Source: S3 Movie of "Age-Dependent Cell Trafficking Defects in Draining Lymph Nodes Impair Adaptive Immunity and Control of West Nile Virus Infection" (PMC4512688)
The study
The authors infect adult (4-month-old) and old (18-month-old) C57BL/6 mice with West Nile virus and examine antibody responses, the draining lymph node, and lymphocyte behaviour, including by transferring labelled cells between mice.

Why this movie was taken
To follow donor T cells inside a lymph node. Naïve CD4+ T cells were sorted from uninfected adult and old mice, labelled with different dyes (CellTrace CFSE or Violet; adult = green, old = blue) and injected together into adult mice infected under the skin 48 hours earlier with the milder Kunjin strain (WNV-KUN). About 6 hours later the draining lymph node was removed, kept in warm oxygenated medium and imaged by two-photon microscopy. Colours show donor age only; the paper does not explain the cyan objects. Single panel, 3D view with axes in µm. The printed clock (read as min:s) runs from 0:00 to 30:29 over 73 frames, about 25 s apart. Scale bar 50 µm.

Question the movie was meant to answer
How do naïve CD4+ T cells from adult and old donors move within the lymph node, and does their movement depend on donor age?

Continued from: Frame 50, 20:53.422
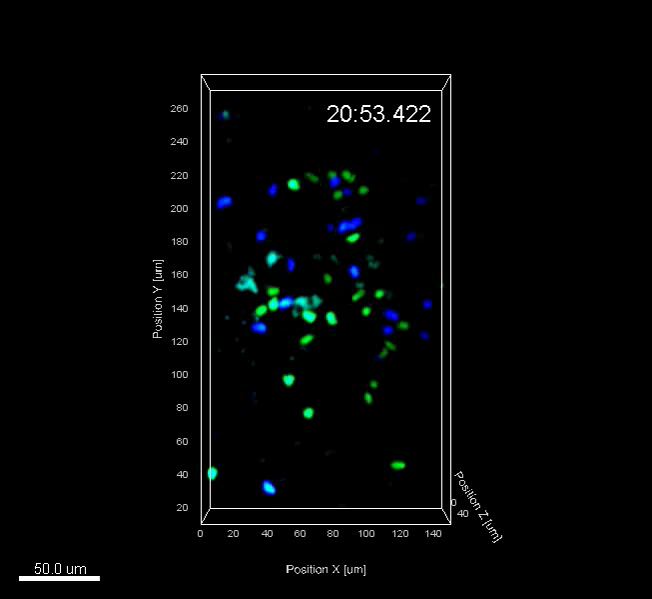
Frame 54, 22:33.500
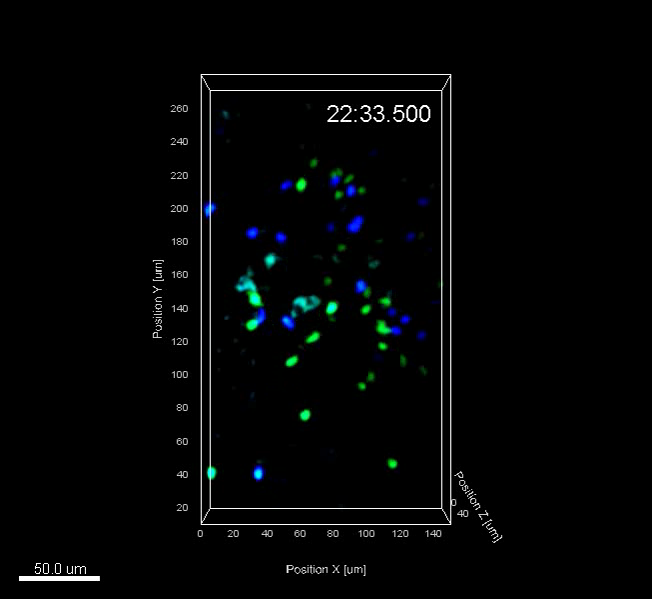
Naïve CD4+ T cells of both ages keep searching at overlapping speeds, and the longest clear run is now an old cell's. It leaves the flank of the upper compact body and crawls steadily for about 18 µm in 100 s (roughly 11 µm/min), so the adult advantage of the last interval did not persist. The lowest old cell makes most of its 11 µm shift in about 50 s, then stops. The adult that sprinted at lower right slows to about 8 µm in 100 s, and another adult below it stays rounded and barely moves. These changes fit a motor that switches between polarised crawling and rest.

At the central irregular body, the old cell presses against the stationary core, then leaves downward by about 11 µm, so this contact was brief. Two adults beside it merge and separate, one climbing along the right flank. On the left, an adult and an old cell swap sides through a transient dual signal, probably overlap, while another adult reaches the large left-hand body.

The right-hand old group again shows three cells, so one had probably been hidden by overlap. The bright lower-left dual-signal cell remains stalled.

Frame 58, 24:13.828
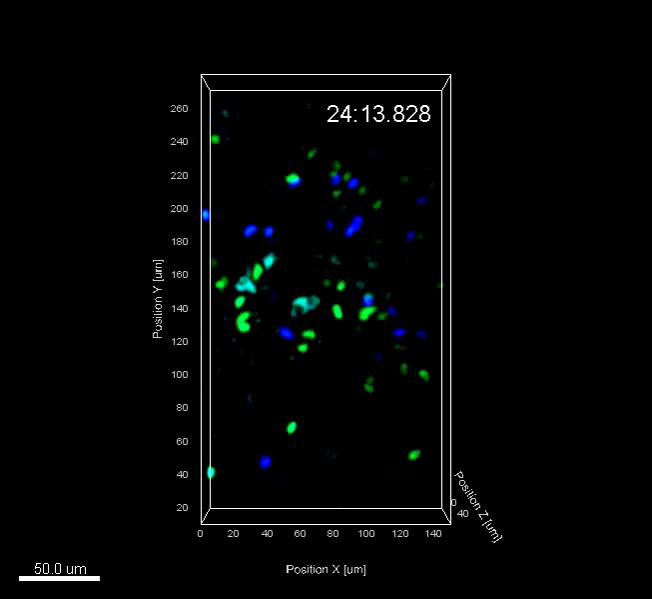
Naïve CD4+ T cells of both ages keep searching, but the fastest clear runs are again adult. An adult separates from the crowded right-hand adults and covers about 14 µm in the last 50 s (roughly 16 µm/min), while the lower-right adult that had rounded up stretches and travels about 15 µm in 100 s, so it had only paused. Old cells advance more modestly, mostly up to about 9 µm. Since an old cell led the previous interval, this alternation still cannot establish an age effect.

At the large left-hand body, one adult overlaps the stationary core, then adults appear above and below it. One climbs toward the upper compact body, suggesting brief contact or passage at another depth. Nearby, an old cell fades out as an adult emerges beside it and abuts another adult in a curved pair.

At the top, an old cell slides beneath an adult, making a new dual signal. One old cell of the right-hand trio disappears, probably through depth or overlap. The bright lower-left dual-signal cell remains stalled.

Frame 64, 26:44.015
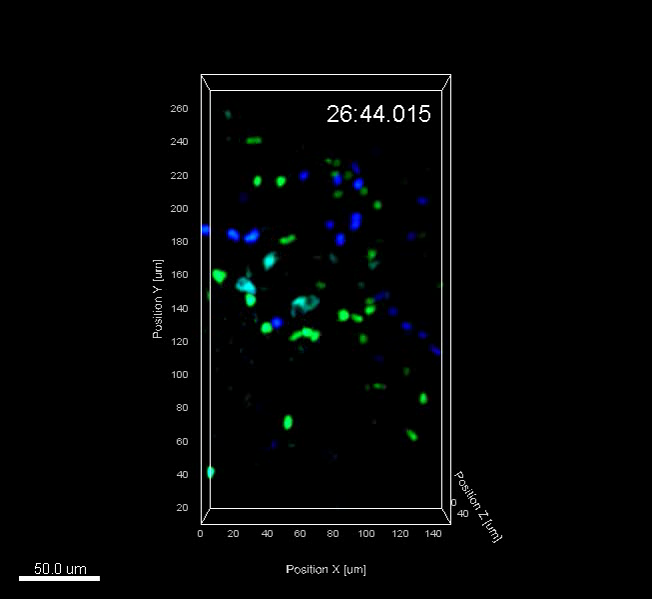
Naïve CD4+ T cells of both ages keep searching, and three adults sustain the longest visible runs. One passes between the large left-hand and upper compact bodies and covers about 27 µm in 150 s (roughly 11 µm/min); another crosses the top left at about 9 µm/min. The third reaches the central irregular body, turns along its flank and joins two adults below after about 30 µm. The core stays put, so this fits guidance along stroma or a sessile cell, or passage at another depth.

The best old runner enters from the left edge and travels about 20 µm (roughly 8 µm/min) toward two old cells that merge into one signal. These few tracks lean adult but still cannot show an age effect.

The curved adult pair splits, one leaving past the left edge at about 16 µm/min while the other abuts an old cell. The newer dual signal at the top separates, confirming overlap, whereas the mixed pair beside it has adjoined since the first frame and still does. The lowest old cell fades, probably in depth.

The dual-signal cell at the lower-left edge remains stalled.

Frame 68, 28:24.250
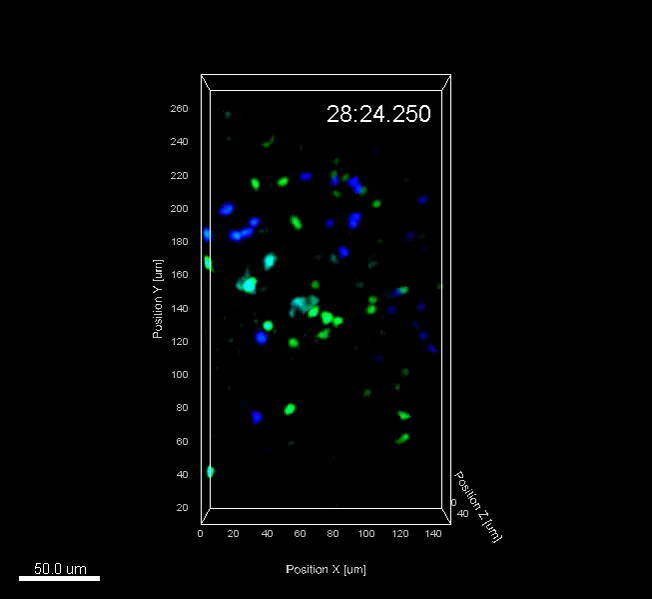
Naïve CD4+ T cells of both ages keep searching at overlapping speeds. An old cell slips past a nearly motionless adult, hidden for one step, and emerges about 13 µm away in 100 s (roughly 8 µm/min), so that contact did not hold it. An adult at lower right covers about 15 µm (9 µm/min), and one above the upper compact body about 13 µm.

Adults again gather at the central irregular body: two stream in from the right, one apparently covering about 19 µm (11 µm/min), the interval's longest run, and mix with those below until one abuts the core. Another adult climbs about 9 µm onto the large left-hand body. Both cores stay put, which still fits sessile cells or stromal junctions, but passage at another depth is not excluded.

At upper left, the merged old pair resolves as one member moves off, so overlap explains it. Another old cell brightens while travelling about 12 µm, and one appears in the sparse lower region; both probably rose from depth. The lower-left dual-signal cell remains stalled.

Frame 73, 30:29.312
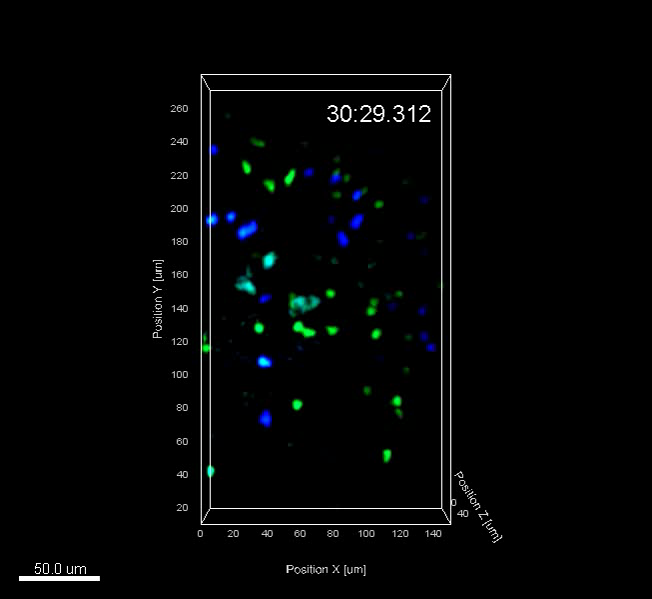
Naïve CD4+ T cells of both ages end the movie as they began, searching by runs and pauses. The longest clear run is an adult's: below the upper adult pair, it barely moves for 25 s, then crawls about 26 µm to them (roughly 15 µm/min). The best old runner apparently covers about 22 µm (10 µm/min) and merges into a group of old cells at upper left. The best tracks lean adult again, but testing an age effect needs averages over all tracks.

The adults gathered at the central body disperse. One slides round its lower edge and dims on the left flank, while others move along below or away. Another leaves the large left-hand body, passes the upper compact one and fades, probably in depth. The cores stay put, favouring brief contact or passage over stable capture. Not every meeting is brief, however: the mixed pair at the top, together since the first frame, has still not parted.

Left of centre, an old cell crawls about 14 µm and gains some dual signal as it brightens, away from any visible adult; dye bleed-through may therefore add to overlap. The lower-left dual-signal cell remains stalled.

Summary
Naïve CD4+ T cells look for antigen by crawling through lymph node tissue. From other work, stromal CCL19 and CCL21 support this crawling through CCR7 and actin flow, and dendritic cells are sampled briefly (PMC4865483). At 0:00, adult and old donor cells already lie intermingled, so both have homed. By 1:16 both crawl on individual headings with no evident common target, and they continue to the end.

Runs alternate with pauses. An old cell reaches about 14 µm/min at 5:26, and an adult nears 20 µm/min late in the interval ending at 6:41. Most contacts dissolve: a mixed pair at upper left persists from about 9:12 but parts by 13:48, and two groups separate by 19:38. The exception is an adult and an old cell at the top, which stay about 4 µm apart for all 30 minutes while others pass. Many other dual signals were cells overlapping in depth.

Three irregular dual-signal bodies hold their cores in place throughout while T cells arrive and leave, which fits sessile cells or stroma. A fourth dual-signal object, at the lower-left edge, crawls about 12 µm by 2:31 and then stops, so it behaves as a cell. After 22:33 the longest clear runs are adult, although old cells still cover up to about 20 µm per interval. I saw no large stable cluster or clear division.

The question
The movie answers this partly. Both ages crawl by runs and pauses, with overlapping speeds (typically 8–12 µm/min in clear runs) and turning paths. Followed in the plane of view with pauses included, tracks average about 5–6 µm/min for adult cells and about 5 µm/min for old ones, and their medians are close (5.5–6.5 and 5.6–5.7 µm/min). A large loss of motility in old cells would have shown.

It does not settle a small age effect. The slight adult lead comes partly from a few parked old cells and weakens when dimmer cells are counted. Motion in depth is hidden, which lowers all these speeds, and cells change identity in crowds. Both labels fade by about a third over the movie, so dim cells drop out. With one adult host, and one dye per age, dye effects also cannot be separated from age.

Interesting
1. Some old cells look parked. Near the right edge, three dim old cells stay within about 4 µm for all 30 minutes, although a neighbour started moving at 15:28; a dim adult beside one of them stays too. This could mean a larger arrested fraction with age, or poor health or local tissue. Confidence is high for arrest in this view, low for age. Test: 3D tracking with a viability dye and swapped labels.

2. The top mixed pair never parts, and adults near it also move little. A shared dendritic cell or stromal junction could hold them, or two stalled cells could overlap in depth. Confidence is high that the association lasts, low on contact or antigen. Test: depth-resolved imaging with CD11c and calcium reporters.

3. T cells, particularly adults, repeatedly visit the central irregular body (17:08–30:29). It could be a phagocyte, dendritic cell or stromal junction that briefly delays them. Confidence is high that its core is stationary, low on identity or attraction. Test: CD11c or stromal reporters, and comparing visits with randomised tracks.

4. The lower region starts sparse and later contains more adults than old cells (13:48, 30:29). Adults may disperse further, or simply enter from other depths. Confidence is low. Test: displacement analysis in 3D, with B-cell follicles labelled.

